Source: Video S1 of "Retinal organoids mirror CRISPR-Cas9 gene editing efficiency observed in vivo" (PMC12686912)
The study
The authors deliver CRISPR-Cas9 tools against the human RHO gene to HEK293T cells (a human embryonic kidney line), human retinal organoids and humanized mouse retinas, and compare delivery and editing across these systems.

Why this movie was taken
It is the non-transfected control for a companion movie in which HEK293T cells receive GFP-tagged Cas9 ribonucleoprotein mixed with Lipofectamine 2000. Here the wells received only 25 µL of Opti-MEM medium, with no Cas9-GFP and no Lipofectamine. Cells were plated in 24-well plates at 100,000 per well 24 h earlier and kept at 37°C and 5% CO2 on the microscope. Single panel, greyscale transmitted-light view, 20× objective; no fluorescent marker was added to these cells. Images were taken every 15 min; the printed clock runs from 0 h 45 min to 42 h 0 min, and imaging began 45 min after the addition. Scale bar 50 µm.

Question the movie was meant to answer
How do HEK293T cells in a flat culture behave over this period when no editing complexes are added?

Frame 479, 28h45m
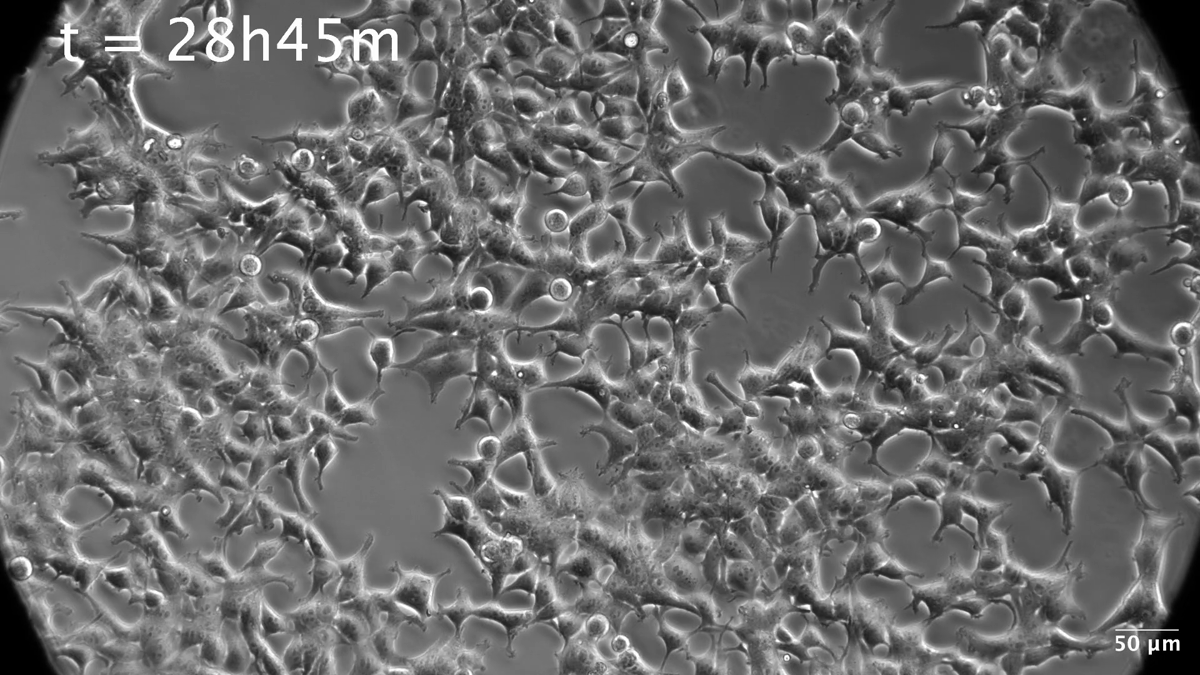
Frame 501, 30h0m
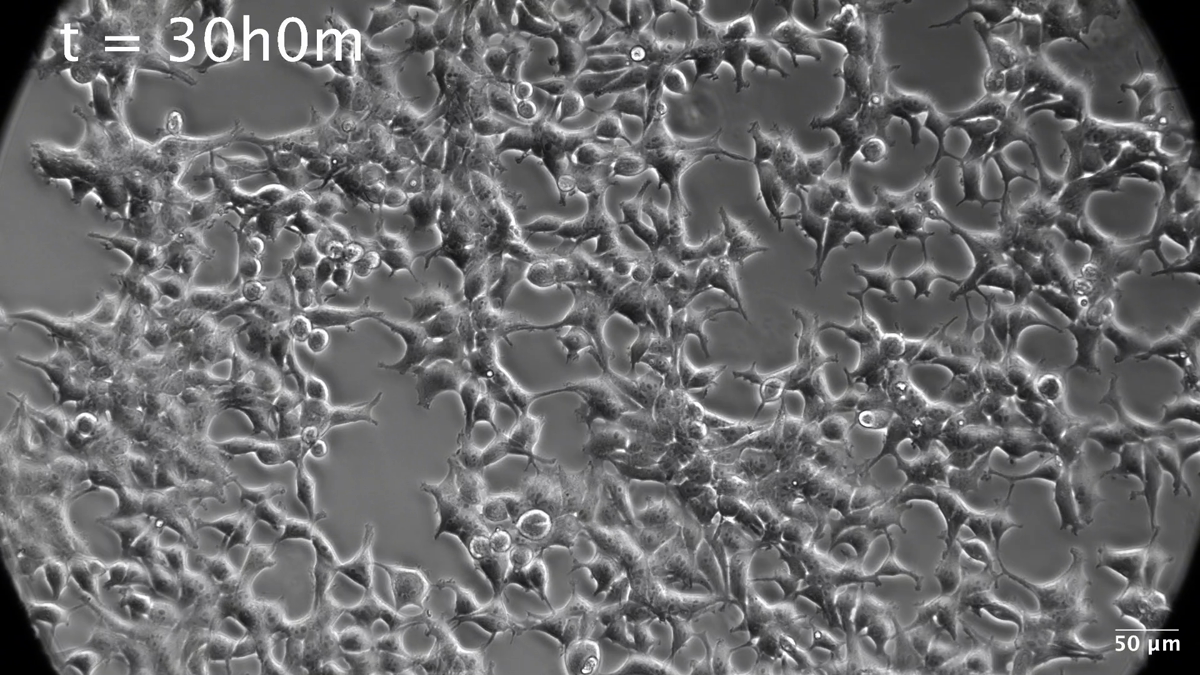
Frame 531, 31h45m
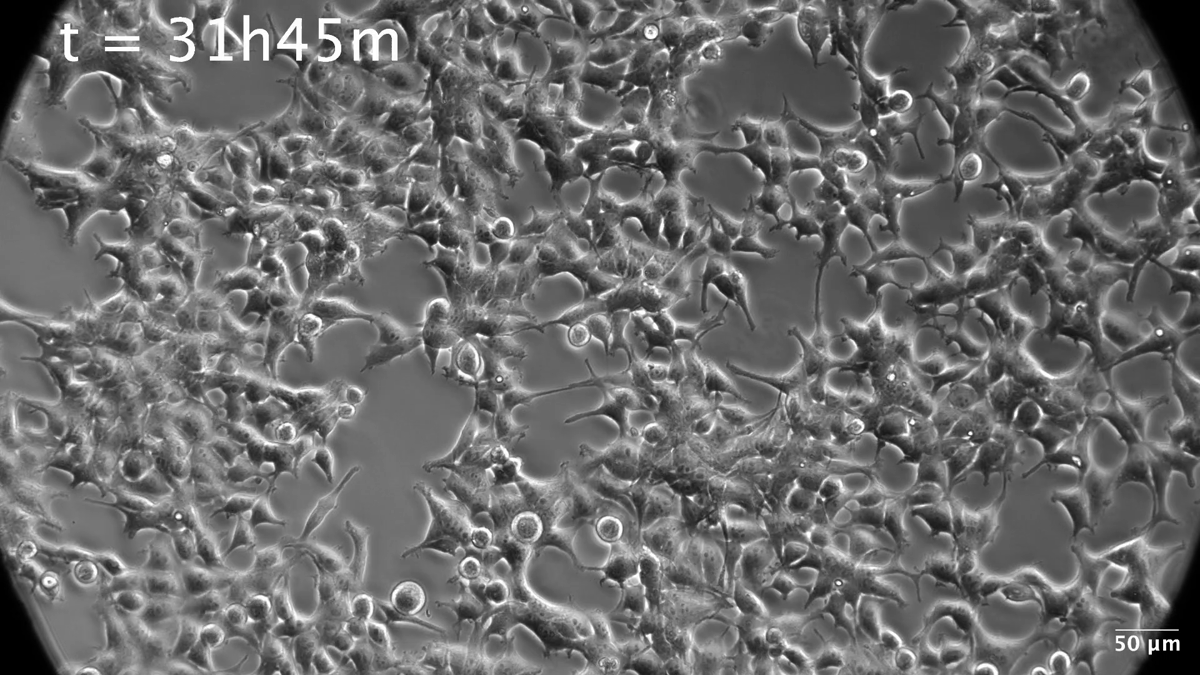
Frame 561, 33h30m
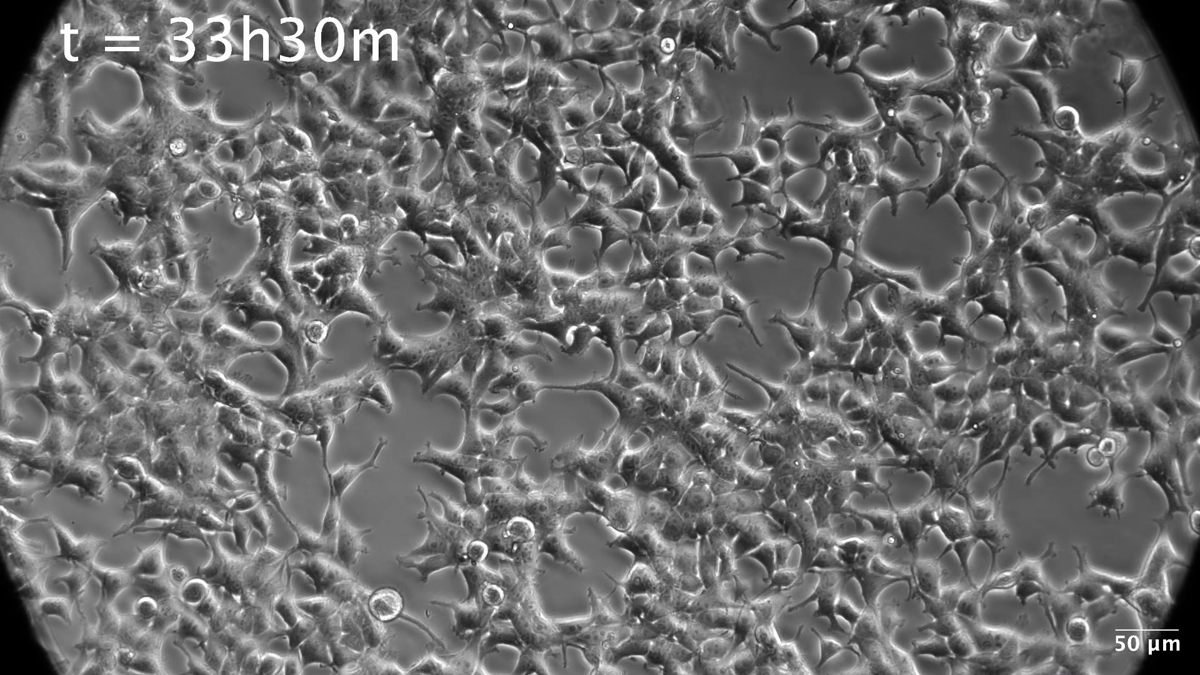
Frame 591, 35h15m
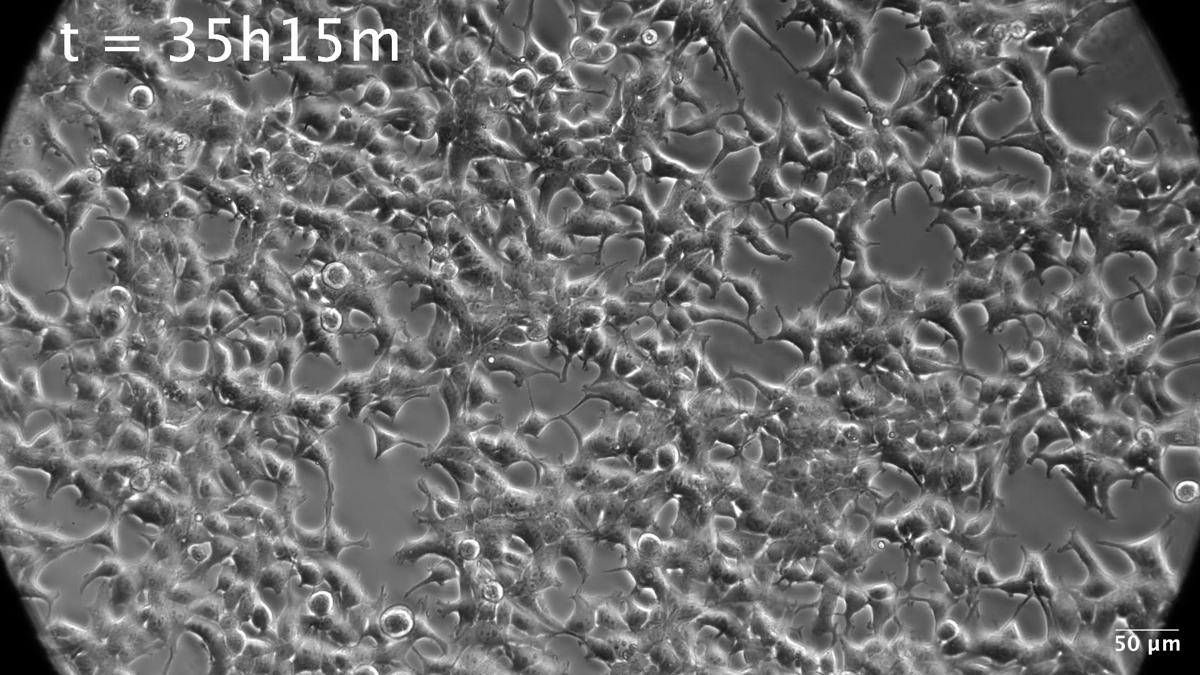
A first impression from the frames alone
Oversized, slow-dividing rounded cells cluster in one neighbourhood. Seen: between about 30h and 34h several unusually large round cells sit within roughly 150 µm of one another. One stayed round about three and a half hours, a neighbour may have had a furrow regress, and the nine-hour giant lies close by. Rounded cells elsewhere are mostly smaller and faster. Inference: they could be a clone descended from one tetraploid or polyploid founder, so that size and mitotic difficulty are inherited together. Chance or a shared local condition is also possible. HEK293T is known to be aneuploid, so large cells alone are not surprising; the clustering is.

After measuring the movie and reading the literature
Two giant abnormal divisions, no proven clone
Two of 86 rounded kidney-line cells counted between about 29 and 36 hours were clear giants that rounded up for hours and came out misshapen; about 1 in 10 random pairs lie as close together, and the one giant followed back had not divided for about 30 hours, so nothing here shows that they are a family.

What could not be tested comes first. Common ancestry was not established or refuted: one of the three named cells (A) was traced back, B was lost in the crowd, and C was not traced to a founder. The film has no DNA or spindle marker, so polyploidy and extra spindle poles remain inference.

The first reader saw several oversized, slow-dividing rounded cells in one neighbourhood of untreated HEK293T cells and suggested a clone. Two of the cells are real giants. Cell A stays round for about 9 h from about 31.5 h, and cell B for about 3.5 h from 30.0 h. They measure 24.5 and 23.7 µm; the median of 86 curated rounded tracks is 15.8 µm. A leaves as a lobed body and then seems to flatten as one mass. B leaves blebbed and lobed. Cell C splits into two bodies that then show a single outline, which fits furrow regression, but it ranks 17th of 86 in size and was round for under about 1.5 h.

The case for a cluster is weak but mixed. A and B are 127 µm apart, as are 9.9% of random pairs or closer. The largest 3, 4, 5 and 6 cells are not significantly grouped. Against my reading, the largest 8 and 10 reach p of 0.02-0.03, neighbours resemble each other in size (p = 0.026), and A, B and C together give p = 0.019. These figures are uncorrected; the first two rest on diameters some of which halos inflate, and the third on a trio chosen after seeing it. A large slow cell also occurs elsewhere in the movie. The companion movie holds at least one candidate, round for about 4 h, and another large round cell that the detector missed.

A was followed by eye to the first frame without a division, about 30.5 h. B and C are therefore not its daughters born in the film. Earlier ancestry is open, since A's precursor touched a strand whose cells later joined the central group. Rough outlines suggest A may have been fairly large early on, and contact with neighbours leaves fusion possible.

The simplest account is occasional mitotic failure in an aneuploid line, two cases being close by chance. Abnormal multi-way mitosis is well described in tetraploid cells. Figure 1B and the passages read in the paper and supplement do not mention these cells. What is left is one detailed history, cell A, of a known kind.

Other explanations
1. Clone from one founder (about 8%). For: two giants 127 µm apart; A-B-C p = 0.019; early strand contact; early outlines of A (about 1260-1580 µm² in clean frames 51-163) exceed the medians of other outlined objects (396-963 µm²), so A may already have been large. Those outlines include halo, and the comparison set includes debris and is capped at 1500 µm². Against: A made no daughters for about 30 h; C is normal-sized; a similarly large slow cell lies elsewhere.
2. Shared local condition (about 12%). For: neighbour size correlation p = 0.026; small granular long-lived round cells nearby. Against: round cells of ordinary size and short duration in the same area and hours.
3. Dying or detached cells (about 5%). Against: A's lobed body appears to flatten afterwards; B shows plate-like lines.
4. Fusion with a neighbour before rounding (about 3%). For: A appears broad after contacts from about frame 295. Against: no fusion event seen.
5. Artefact (about 2%). Against: A and B keep clear outlines over about 14 or more distinct images; halos affect other cells' sizes.

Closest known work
Nearest opened: PMC3208627 (passages): live imaging of tetraploid human and mouse cells shows multipolar mitosis, more often when p53 is impaired. Same: abnormal mitoses seen live. Differs: tetraploidy is the studied condition, DNA is marked, other cell types.
PMC11287020 (passages): after induced genome doubling, cell lines differ in bipolar versus multipolar mitosis. Differs: induced.
PMC6721694 (passages): heat-stressed cells become polyploid by slippage, cytokinesis failure or fusion and then divide multipolarly; fusion without heat is rare (0.2-0.4%). Differs: heat, other lines.
Not opened, openings only: PMC13325660, rare spontaneous multipolar mitosis with polyploid progeny; PMC554097, no checkpoint for tetraploidy or cytokinesis failure.
Left as new: only the unlabelled single-cell history of A (about 30 h undivided, about 9 h round, lobed exit) in an untreated culture, n = 1. My searches returned nothing on clustered giant mitoses in HEK293T, which is weak evidence of absence.

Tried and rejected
Ring-template detector found too few cells; replaced by gradient voting plus curation by eye. The diameter fit overestimates haloed cells, so groups of 8-15 are weak evidence. Outlining A failed once cells touched, so no growth curve is claimed, and its early values do not show that A began at ordinary size. Counting nuclei in A was inconclusive. Backtracking B was ambiguous. The companion screen missed a visible large cell. My first draft said no slow large cell was found there; the track at x 325, y 306 contradicts that and it is corrected. All 40 calls are spent, so no missing test could be added.

